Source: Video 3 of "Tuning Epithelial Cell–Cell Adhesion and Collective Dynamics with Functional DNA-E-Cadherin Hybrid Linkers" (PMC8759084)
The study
The authors use A431D epithelial cells, which lack their own E-cadherin, and express a truncated E-cadherin whose two outer extracellular domains (EC1 and EC2) are replaced by a SNAP-tag. Benzylguanine-tagged DNA strands bind the SNAP-tag, and complementary linker strands can pair between cells. The E-cadherin transmembrane and intracellular parts are kept. They test what the DNA linker does to cells and cell groups.

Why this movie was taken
It follows live neighbouring cells after the DNA linker is added; cells without linker were filmed separately. Three panels show the same field. Left: interference reflection microscopy (IRM), grey. Middle: SNAP-E-cadherin-mCherry, shown in blue, with the brightest signal white. Right: the actin cytoskeleton labelled with SiR actin, red. The printed clock runs from 0 to 130 min over 14 frames, so about 10 min apart if evenly spaced. The exact time of linker addition relative to 0 min is not stated. Scale bars are probably 10 µm, as in the matching figure.

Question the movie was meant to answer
After the DNA linker is added, do the contact between neighbouring cells, the SNAP-E-cadherin signal and the actin change over time, and if so where and how?

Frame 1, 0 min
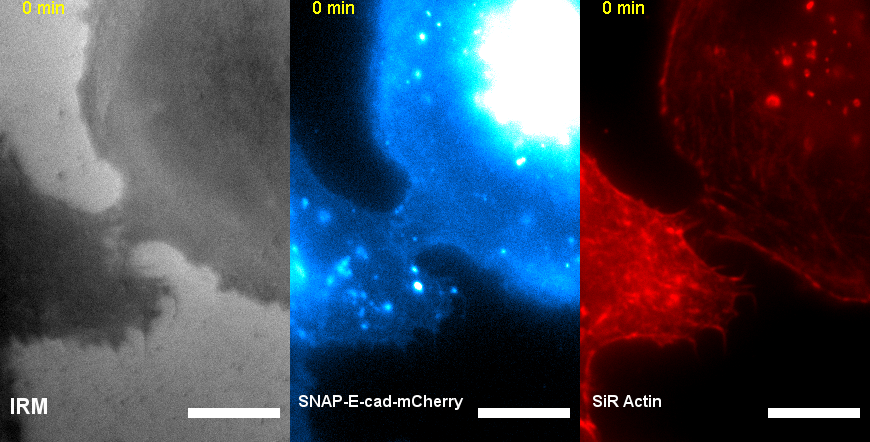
Two neighbouring A431D cells meet here, and the experiment asks whether a DNA bond can stand in for cadherin's own adhesive bond. Normally E-cadherin's outermost EC1 domains bind between cells, while its tail recruits p120- and β-catenin, and α-catenin links the complex to actin. Bonds that hold can gather cadherin into clusters and reorganise actin along the contact. These cells lack that native bond, but SNAP-E-cadherin keeps the tail, so DNA pairing could in principle engage the same machinery.

At 0 min the cells touch only across a short bridge, with cell-free gaps on both sides. SNAP-E-cadherin-mCherry is spread over both cells and in scattered puncta, probably partly vesicles, with no continuous line enriched at the contact. The saturated area in the larger cell probably reflects its thick central region and internal protein pools, not adhesion. The smaller cell has dense, patchy actin and a tapered front bearing thin spikes, either filopodia or retraction fibres; its darker IRM signal suggests closer apposition to the substrate. The larger cell has fine fibres and a thin cortical actin rim along its free edge. Actin forms no continuous belt along the contact, so this looks like touching without a mature junction, although linker may already be present.

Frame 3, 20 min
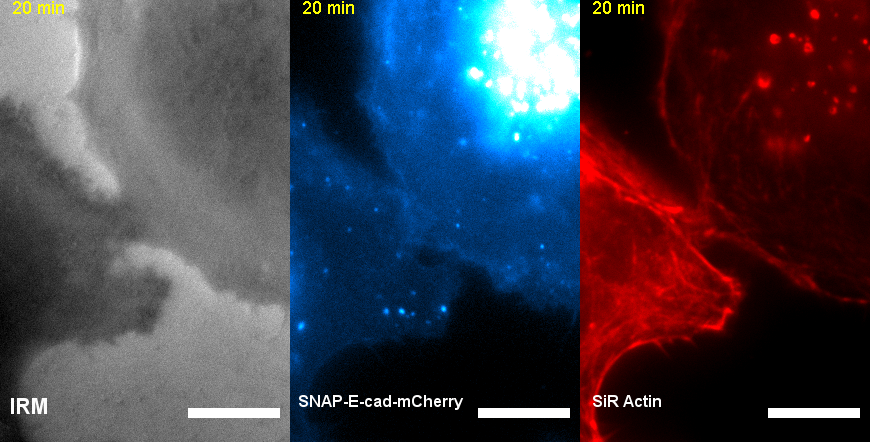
The smaller cell is reorganising its actin as the two cells draw closer, an early step that could prepare a junction but does not yet make one. By 10 min its patchy actin has become distinct fibres. By 20 min thick bundles run along its upper margin into the contact, and its spiky front has become blunter, with actin along its edge. Such bundles probably carry myosin tension, though myosin is not labelled, and ordinary migration could produce them too.

The upper cell-free gap narrows from a broad bay to a wedge. Below the contact, SNAP-E-cadherin signal now covers much of the gap that still looks bright in IRM, so thin membrane may be extending there above the glass.

SNAP-E-cadherin shows only a faint, uneven line at the contact, without strong clustering. Away from the contact, its signal falls by more than half in the smaller cell but by about a third in the larger one. That difference is too uneven for bleaching alone, so the smaller cell may also be flattening, moving its internal pools or sitting differently in focus. DNA pairing may be holding the membranes together, but these frames cannot establish that.

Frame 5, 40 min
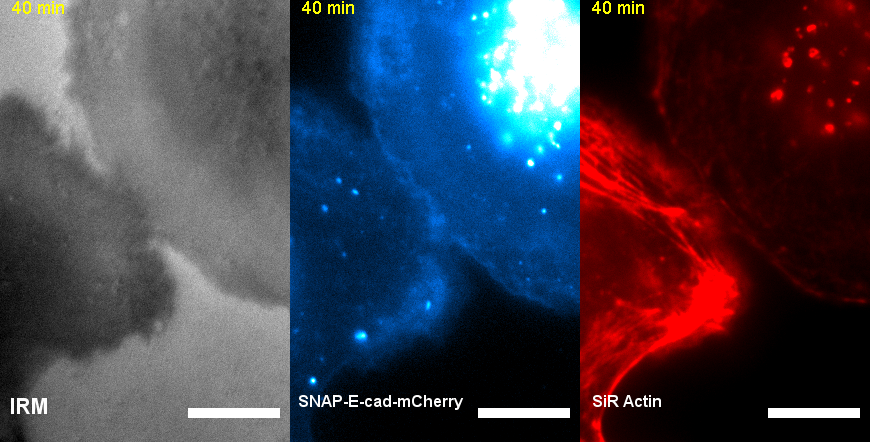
The two cells are lengthening their contact, to roughly twice its length at 20 min, while the smaller cell gathers actin most strongly at its front, beside the contact rather than along it. Cell-free space shrinks from both ends: the upper wedge becomes narrow and ragged, and the smaller cell's dark IRM footprint fills the notch below. That supports the earlier suggestion that membrane was already reaching over this gap.

The front's actin edge thickens by 30 min and is a dense, saturated mass by 40 min, where bundles from the upper margin and lower edge converge. The smaller cell's central actin has meanwhile fallen to little more than half its starting signal, so some of the front's actin is probably redistributed rather than all newly made. Local polymerisation and myosin-driven gathering could both contribute. SNAP-E-cadherin also brightens modestly there, which could simply mean thicker or folded membrane. The larger cell's thin actin rim dims along with the rest of that cell and thickens nowhere, so the strong response is one-sided.

SNAP-E-cadherin now traces a more continuous, still faint line along the contact. This may be early cadherin accumulation held by DNA pairing, but overlapping membranes would look similar. Without a matching actin belt, the junction still looks immature.

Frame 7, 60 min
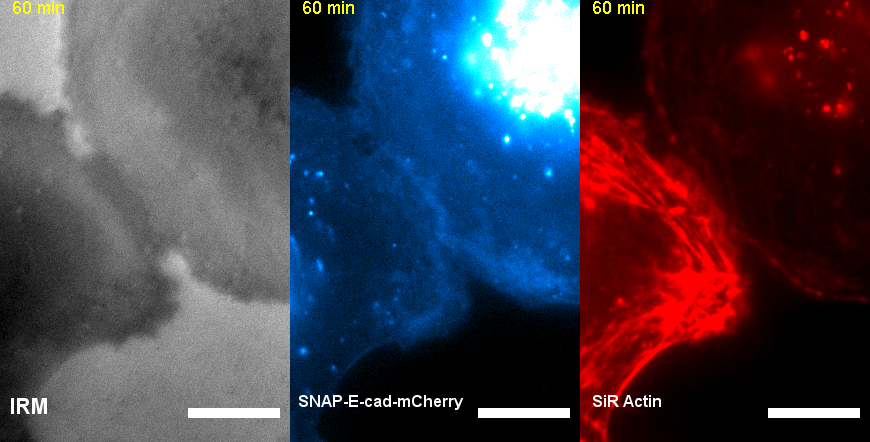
The two cells are closing their contact further, and the smaller cell is now aligning actin beside it. Their margins meet across most of the upper wedge, leaving a small pocket that is bright in IRM and poor in SNAP-E-cadherin, so it is probably a real remaining gap. The lower notch also shrinks to a small bright spot, but SNAP-E-cadherin signal reaches it, which suggests membrane raised off the glass. Between them, a dark IRM strip appears, probably where one cell's thin margin lies close to the substrate.

By 60 min the smaller cell's actin forms bundles that curve alongside the contact and converge at its front. The huge actin mass at 50 min is mostly not a burst of assembly: SiR-actin signal is about 1.5 times brighter in both cells in that frame alone, an imaging change. Allowing for that, bright actin at the front grows only modestly from 40 to 60 min, while bundles spread along the margin beside the contact. Tension along a holding contact could align them, but a contractile migrating margin could too. The larger cell builds no matching bundles.

SNAP-E-cadherin keeps a faint line at the contact, clearest at 50 min and still present at 60 min, roughly a quarter brighter than the membrane beside it. Overlap of two membranes could give that much, so the line persists without maturing into strong clustering. Contact growth and actin alignment are outpacing visible cadherin accumulation.

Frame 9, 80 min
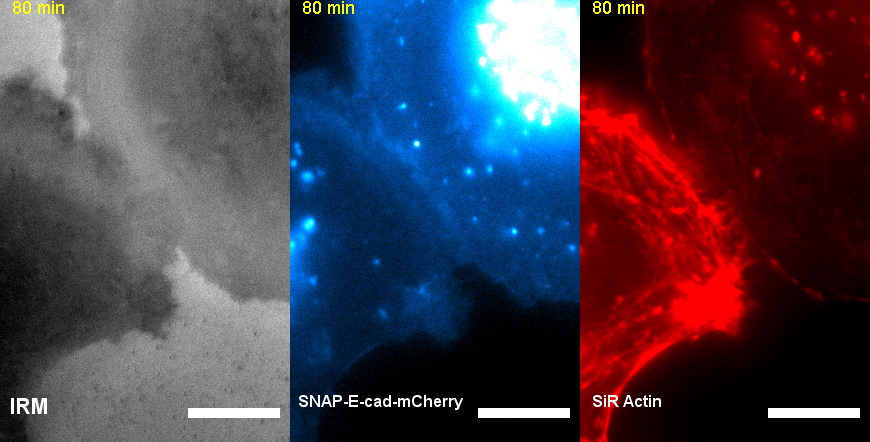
The smaller cell is pulling its actin into two foci at the ends of the contact, linked by bundles along its margin, while the contact lengthens little. At the upper end, a thick actin edge appears by 70 min and is denser by 80 min, as the cell's dark IRM footprint advances beside the wedge. At the front, the bundles draw into a compact mass of about the same total area, so this actin is being rearranged more than added to. Short spikes point toward the larger cell, perhaps filopodia or pulled membrane. Actomyosin tension anchored at the contact ends could produce this pattern, but so could substrate adhesions. The larger cell still builds no matching belt.

Closure is not one-way: the upper pocket rejoins the wedge at 70 min before shortening, and SNAP-E-cadherin recedes from the lower notch, suggesting that the raised membrane withdrew. A thin SNAP-E-cadherin line at 70 min blurs by 80 min. Brighter puncta, perhaps vesicles, appear in both cells, though a focus shift could explain both changes.

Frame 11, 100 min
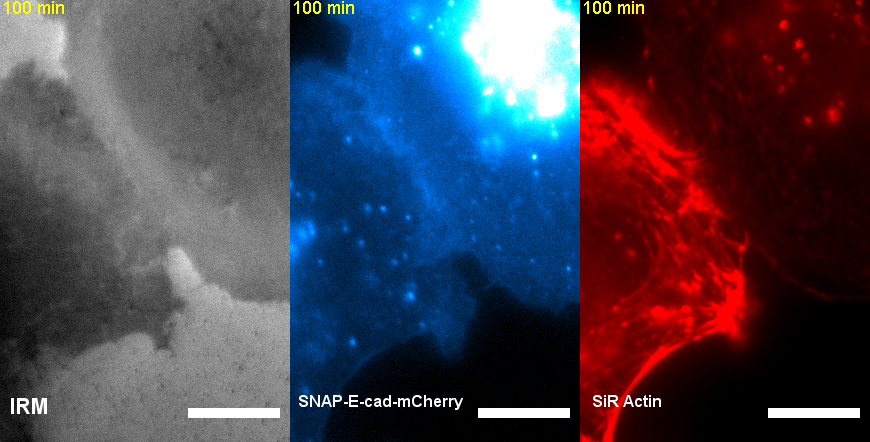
The smaller cell is building its actin mainly at the upper end of the contact now. By 90 min bright actin covers a much wider area there, and by 100 min it shows as thick bundles running beside the contact. All SiR-actin signal is somewhat brighter at 90 min, in both cells, which exaggerates the solid look of the mass. After allowing for this, the upper build-up is real and still present at 100 min, so it accumulates rather than coming and going. Meanwhile the front's own mass thins to a compact tip, so actin is probably being redistributed as well as assembled, perhaps under myosin tension.

The upper wedge closes almost completely as the smaller cell's margin meets its neighbour. The lower notch persists, open in IRM and poor in SNAP-E-cadherin, so it is probably a real gap. Beside it, a curved actin strand reaches toward the larger cell's thin rim. Its concave arc suggests tension between anchored points, perhaps a cell-cell attachment, though a retraction fibre could look similar.

SNAP-E-cadherin forms a broad, faint band along the contact by 100 min, consistent with weak accumulation or overlapping membranes. The larger cell still builds no matching belt, but fine, sparse fibres near its side of the contact now run roughly parallel to it. They may be responding to the same contact, or simply following the cell's edge, as its fibres did at 0 min.

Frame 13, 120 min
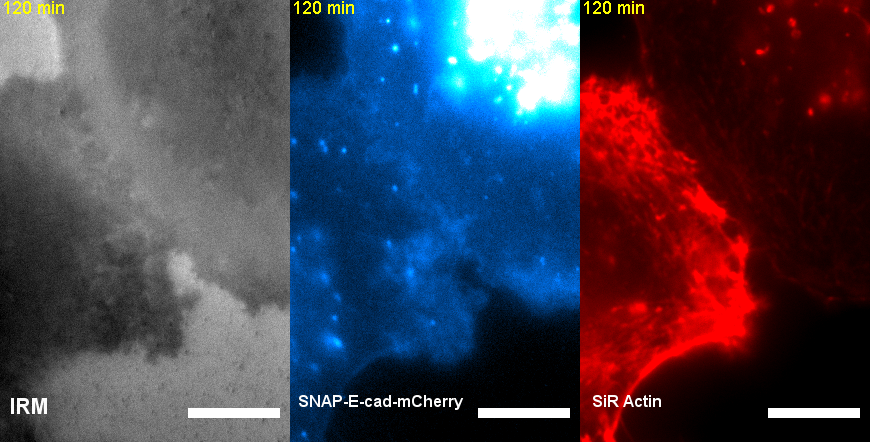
The smaller cell is joining its two actin foci into a nearly continuous band along its side of the contact. At the upper end, the bundles seen at 100 min loosen into a finer, speckled meshwork, while dense actin builds along the middle of the margin and around the front by 120 min. The curved strand near the lower notch thickens at 110 min and is then part of a scalloped edge with small openings. That weakens the retraction-fibre reading and favours actin arcs under tension between anchored points, though whether these grip the neighbour or the glass is unknown.

SNAP-E-cadherin gathers into faint, irregular patches just above the notch and behind the front, and the line along the rest of the contact fades into the neighbouring membrane. Because the IRM boundary becomes mottled in the same region, overlapping or ruffling membranes are as likely as DNA-held clusters. The notch narrows but stays open. The larger cell's free-edge rim stays thin and its fine fibres still run alongside the contact, but it builds no band, so the strong actin response remains one-sided.

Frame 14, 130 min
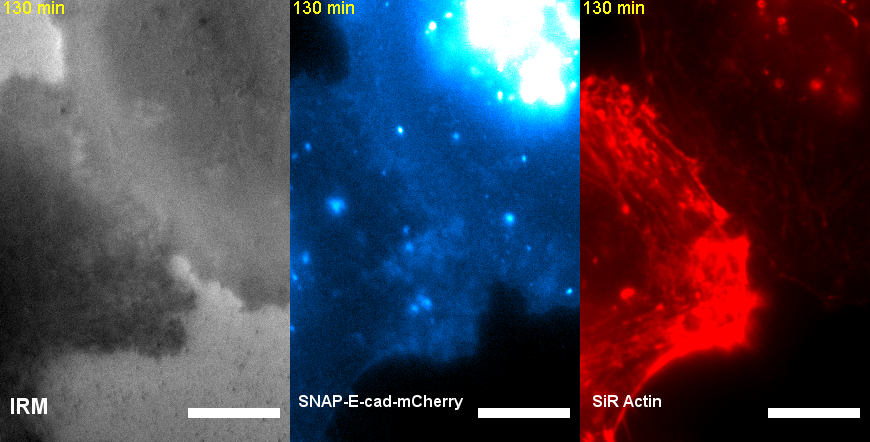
The smaller cell is splitting its margin actin again, drawing a fine cable along the upper contact while keeping dense actin at its front. The speckled meshwork thins and resolves into bundles running beside the contact, with bright actin at the upper end covering about 40% less area than at 120 min, and the middle of the margin thins to a narrow strand. The near-continuous band at 120 min was therefore transient. At the front, the scalloped openings fill in and the earlier arcs merge into a broad mass. Its total area changes little, so gathering of existing actin, probably by myosin, may matter more here than new assembly.

SNAP-E-cadherin now covers the narrow tip of the lower notch, which stays bright in IRM, so membrane has probably bridged it above the glass. The faint patches persist behind the front without sharpening, and no line stands out along the contact; the bright mobile puncta are more likely vesicles than junctional clusters.

Over 130 min, the contact lengthened roughly fivefold and the smaller cell's actin aligned beside it, while cadherin enrichment stayed weak and the larger cell built no matching belt. This fits DNA-held adhesion coupled to actin, but migration remains possible without the linker-free comparison.

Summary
A431D cells carry SNAP-E-cadherin whose outer adhesive domains are replaced by a DNA attachment site, so DNA pairing could hold neighbours together while the retained tail links to actin through catenins. At 0 min the two cells meet across a short bridge with gaps on both sides. If the scale bar is 10 µm, the contact grows from about 4–5 µm at 0 min to 10 µm at 40 min, 20 µm at 100 min and 22–23 µm by 120 min, where it levels off. The upper wedge nearly closes by 100 min, while the lower notch narrows but persists. From 20 to 40 min the smaller cell gathers actin into bundles and a dense front as its centre dims; by 60–80 min bundles run beside the contact, joining foci at its ends. Upper-end actin builds by 90 min, persists to 120 min and thins by 130 min, leaving a fine cable and a broad front. Polymerisation and myosin tension probably drive this remodelling. The larger cell builds no matching belt, though its fine fibres run along the contact from about 80–90 min.

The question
Partly answered. The contact lengthens (compare 0, 40 and 100 min), and actin reorganises clearly, but mainly in the smaller cell: at its front by 40 min and alongside the contact from 60 min. SNAP-E-cadherin changes little: a faint line at 40–70 min, at most about a quarter brighter than its flanks, a broad band at 100 min and patches at 120–130 min, when no line stands out. Focus shifts and membrane overlap limit that reading. The especially bright actin at 50 and 90 min is partly imaging, because both cells brighten together. The movie shows where and when things change, but not that DNA pairing causes it. In the paper's separate 3D images, one pair with the complete linker has a straight, SNAP-E-cadherin-rich interface and one with a single strand does not; this pair does not reach that state. Linker-free cells are not shown here, the time of linker addition is unknown, and this is one cell pair, so migration remains an alternative.

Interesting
First, the strong actin response is one-sided. The cells may differ in contractility or tail-to-actin coupling, but the smaller cell already stains more strongly at 0 min, so SiR actin uptake may contribute. I am confident of the asymmetry, not its cause; imaging genetically labelled actin and myosin in many pairs, with α-catenin depleted in one partner, would test it.

Second, the contact outgrows its cadherin. In other cells, stable E-cadherin clusters need trans-binding, lateral cis-binding and the tail together (PMC4728362). The missing EC1 and EC2 domains normally carry the cis contact, so DNA may supply the trans bond without it. This is a guess; adding back a cis interface and measuring recovery after bleaching at the contact would test it.

Third, the smaller cell's ragged lower free edge becomes smooth by about 30 min and is a concave arc lined by a thick actin cable by 50–60 min. This suggests tension between anchored points, with moderate confidence. Laser-cutting the cable or inhibiting myosin should relax the arc.

Fourth, the smaller cell's dark IRM footprint beside the upper contact turns paler, mostly by 60 min at the margin and later further in. Its membrane may be lifting off the glass or overlapping its neighbour, perhaps trading substrate adhesion for cell contact. My confidence is low; confocal sections with membrane and paxillin labels, before and after cutting the DNA, would test it.

